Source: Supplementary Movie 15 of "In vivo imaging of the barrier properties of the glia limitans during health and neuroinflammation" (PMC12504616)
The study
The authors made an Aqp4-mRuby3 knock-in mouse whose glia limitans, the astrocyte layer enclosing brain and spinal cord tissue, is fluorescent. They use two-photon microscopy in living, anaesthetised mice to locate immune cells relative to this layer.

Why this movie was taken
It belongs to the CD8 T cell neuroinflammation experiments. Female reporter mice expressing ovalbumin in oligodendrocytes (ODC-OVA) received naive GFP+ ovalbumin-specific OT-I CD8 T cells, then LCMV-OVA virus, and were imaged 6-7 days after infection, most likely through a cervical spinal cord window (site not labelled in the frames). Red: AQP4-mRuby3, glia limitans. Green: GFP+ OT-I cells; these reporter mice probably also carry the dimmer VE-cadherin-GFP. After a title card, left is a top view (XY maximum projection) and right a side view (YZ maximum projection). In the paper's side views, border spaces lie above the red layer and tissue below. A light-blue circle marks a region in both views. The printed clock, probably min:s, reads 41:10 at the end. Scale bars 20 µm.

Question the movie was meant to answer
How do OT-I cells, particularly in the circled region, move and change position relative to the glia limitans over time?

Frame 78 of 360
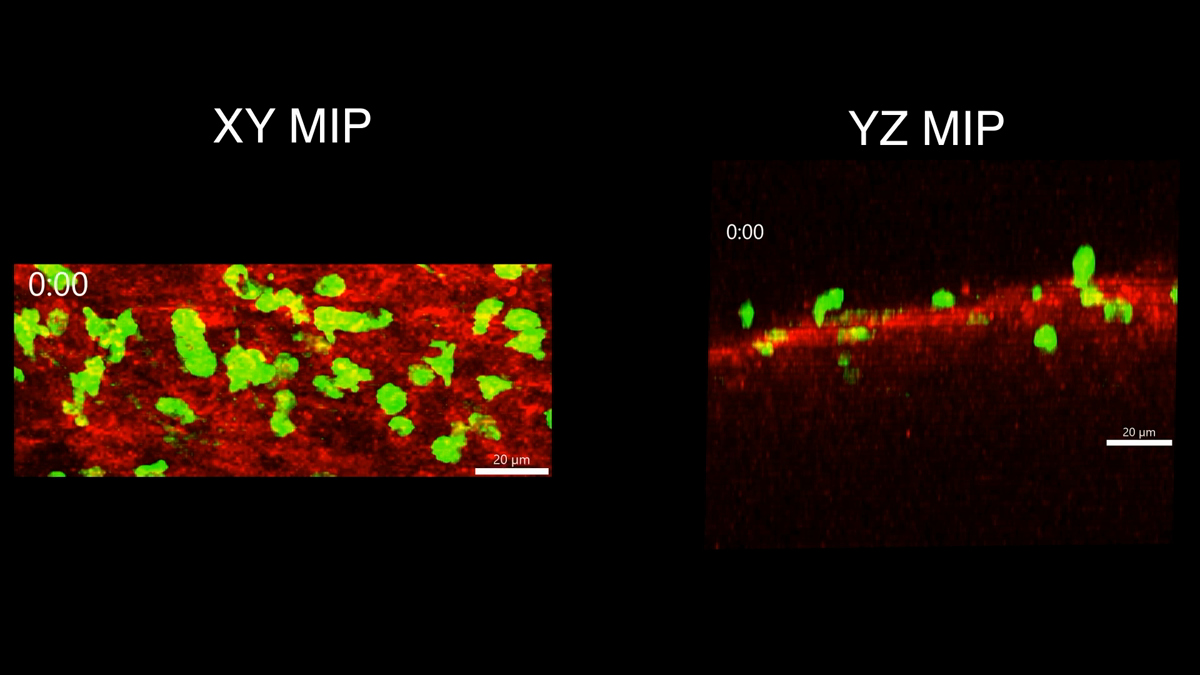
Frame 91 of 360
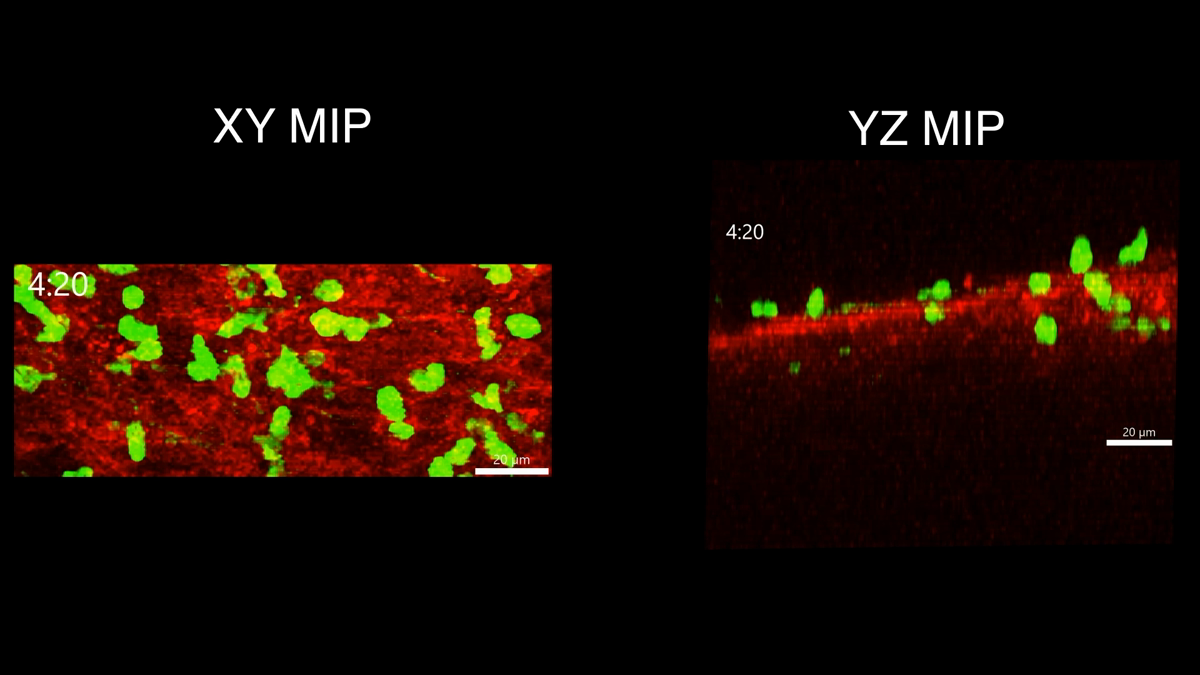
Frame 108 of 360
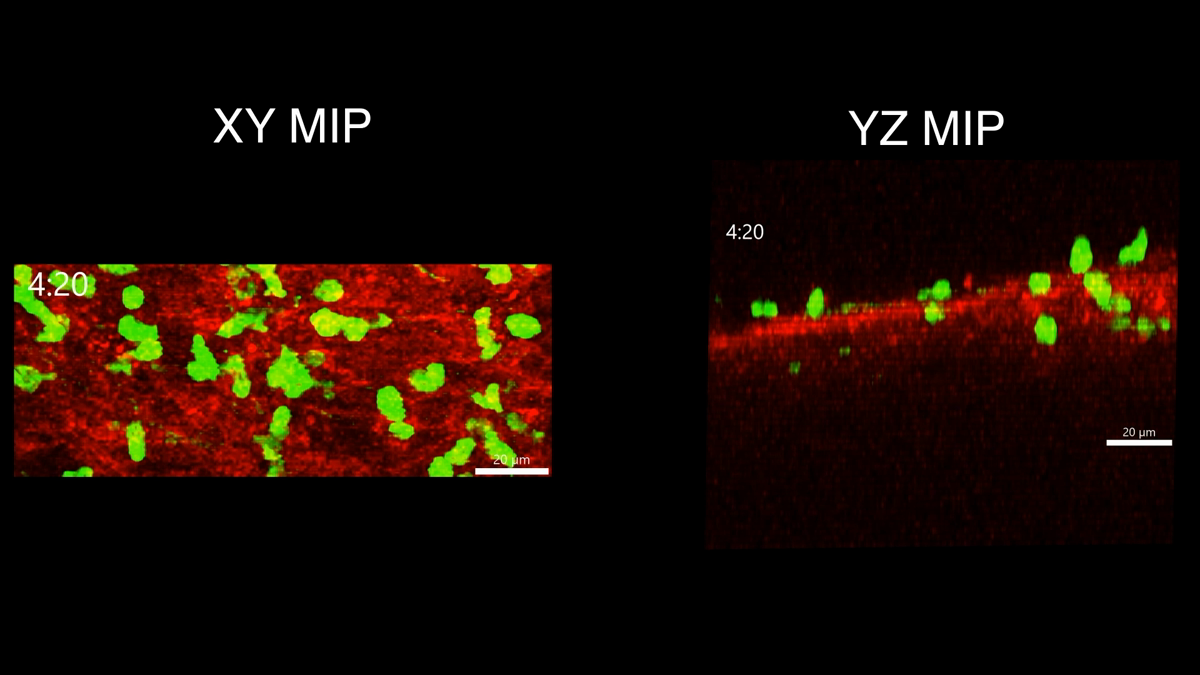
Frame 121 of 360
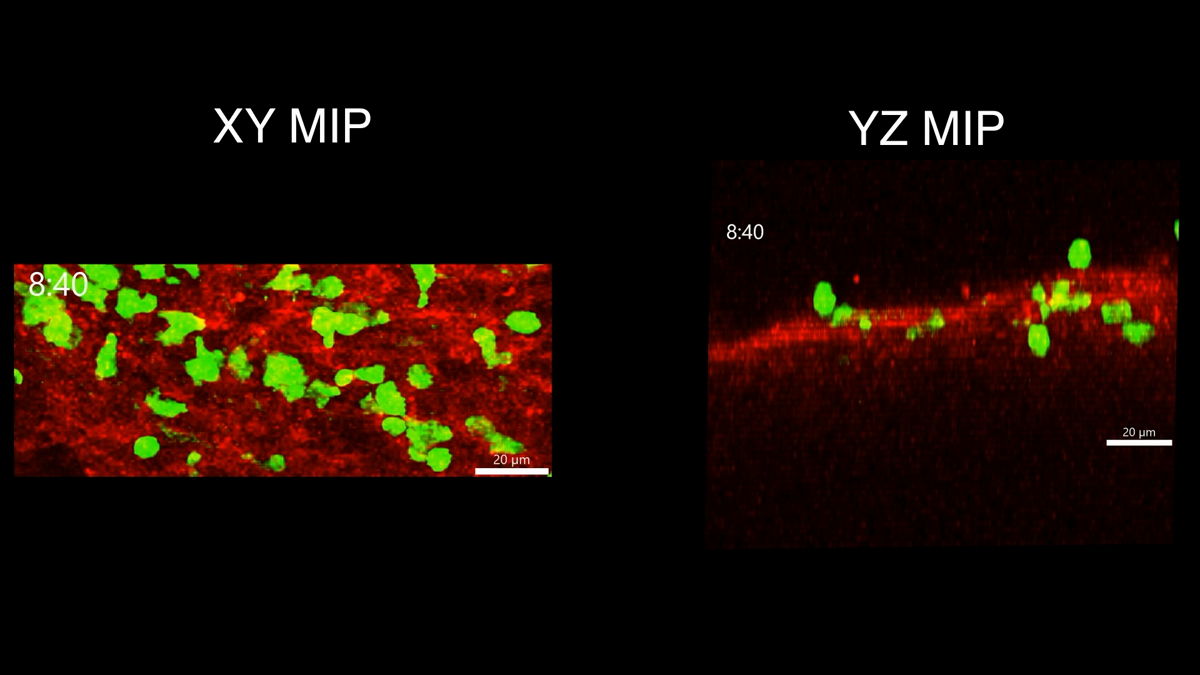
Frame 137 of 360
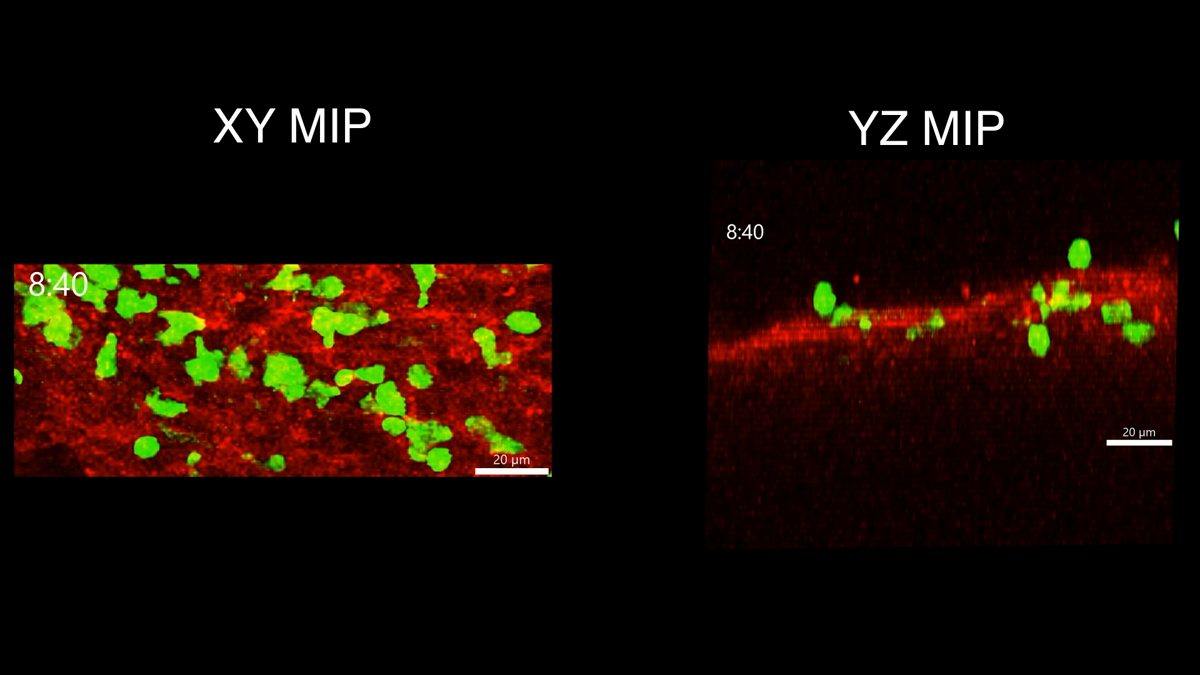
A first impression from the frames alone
T cells within and below the sheet concentrate at one broadened, partly doubled stretch of the barrier. Seen: in most volumes, bodies in or under the AQP4 band gather at this end, including the short-lived chain at 21:40. The band there is broad and at times looks like two lines (for example 15:10 to 19:30) with T cells between them. Known: the glia limitans folds inward around penetrating vessels. Inference: this may be a preferred entry site. It may instead be a fold or perivascular cuff, in which case cells called tissue-side would still be in a border compartment. Curvature across the projected strip could also double the line.

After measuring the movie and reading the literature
Parked T cells where the barrier looks thick
In one spinal cord movie, immune cells inside and below the astrocyte barrier were seen mostly where the barrier looks thicker, but most of that excess comes from two cells that hardly move and one repeatedly occupied spot, and the movie cannot show why the barrier looks thick there.

The glia limitans is the astrocyte sheet that T cells must cross to enter nervous tissue. The question was whether one stretch of it is a preferred gate for CD8 T cells. The deciding tests, single optical planes and a vessel label in several animals, cannot be run on this movie. The one substitute test for its cause that I could run did not support my reading.

Seen: the AQP4 band is about 9 µm deep on the left and 13-18 µm over the rightmost 45 µm, with right thicker than left in 20 of 20 volumes. Yet Movie 14, from the same disease model, is 13-16 µm thick throughout, so thick need not be abnormal. The doubling depends on the threshold: up to 13 of 20 volumes in one bin with a loose test, 7 of 20 with a strict test that keeps T cells out of the valley, at shifting places.

Seen: 8.9 objects within or below the sheet per 100 µm on the right against 2.1 on the left, right higher in 20 of 20 volumes. But two positions are filled in 19 of 20 volumes and a third in 13, so the same cells were probably counted again and again. Without them the excess is 1.5-fold and holds in 14 of 20 volumes. The chain at 21:40 is in one volume.

Seen: the side view contains only the lower third of the top view, about 21 µm deep. Cells lower in that slab lie shallower, so the sheet may slope across it and look thick. However, the slope is not measurably larger at the thick end, and one parked body is about 16 µm below a neighbour 8 µm away, too steep for a gentle curve. Geometry therefore stays an inference, about even odds; a thicker astrocyte layer remains open.

The paper offers an ordinary precedent: the sheet bends inward at vessels, CD4 cells pack around a venule in Movie 12, and an OT-I cell sits in such a bend in the brain. No vessel or dark lumen is visible here, so a vessel is possible but not shown.

Entry at this stretch is untested: I counted no crossing there, and the authors' circled cell is at mid-sheet. In Movie 14, cells within and below the sheet are spread along it. The observation is partly confirmed; a preferred entry site is unlikely (0.07); the cause of the thick look cannot be told. What stands is a caution for this field: a few parked cells and a partial projection can look like a gate.

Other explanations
1. Vessel funnel or cuff, so cells remain in a border space (0.25; a subset of non-flat geometry). For: the source shows a funnel in spinal cord (Suppl. Fig. 5c), T cells beside a venule within the sheet (Movie 12), and an OT-I cell marked in an inward bend of the brain sheet (Suppl. Fig. 9d); the averaged band has a bright inward step near column 320. Against: no dark lumen or vessel outline in side or averaged top view, and vessels are not labelled.
2. Truly thicker or reactive astrocyte layer (0.25). For: width steady in 20/20 volumes; Movie 14 is as thick throughout; no end-specific tilt shown. Against: cannot be separated from projection.
3. Preferred entry site (0.07). For: raw 4.3x, fewer cells above. Against: 1.5x without three positions; the one crossing cell circled by the authors is at mid-sheet; Movie 14 has no such site. No crossing was counted at this stretch, so entry is untested.
4. Blur, brightness, saturation or drift (0.05). Against: peak brightness overlaps (109-153 left, 112-151 in the rightmost four bins), saturation 0.2% of pixels, z drift -7 to +9 µm without matching width change.

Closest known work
Nearest, opened: PMC12504616 (source). Same: T cells located at inward bends of the AQP4 sheet and in cuffs, including an OT-I cell in brain. Different: vessels marked there; here none seen. Left as new: only a per-position count in one spinal cord field, and that the side view is a partial slab. PMC5387098 (opened, passages): T cells reactivated in leptomeninges then cross the glia limitans; no local site in passages read. By abstract opening only: PMC8899531 (astrocytic JAM-A and T cell passage at the perivascular glia limitans), PMC3840398 (CD4 cells pause perivascularly, CD8 go into tissue, viral model), PMC8435747 (border antigen-presenting cells promote CD8 entry).

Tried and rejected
Side view as projection of the whole strip: rejected. Flipped axis: rejected, r 0.13 versus 0.40. Brightness, saturation and drift as cause of width: not supported. End-specific lateral tilt: not supported, intervals for right minus left include zero in all four versions; an earlier comparison of surface cells looked favourable but bootstrapped observations rather than volumes and selected on depth. Lasting double line: not supported by the stricter test, though the looser one gives up to 13/20 volumes. Movie 14 slab test inconclusive, r up to 0.39, so the projected depth of the control is unknown. Width-versus-cells correlation over ten bins, 0.80 in Movie 15 and 0.66 in Movie 14: favours a link, but few non-independent bins, small width range in Movie 14, and T-cell masking may affect width.

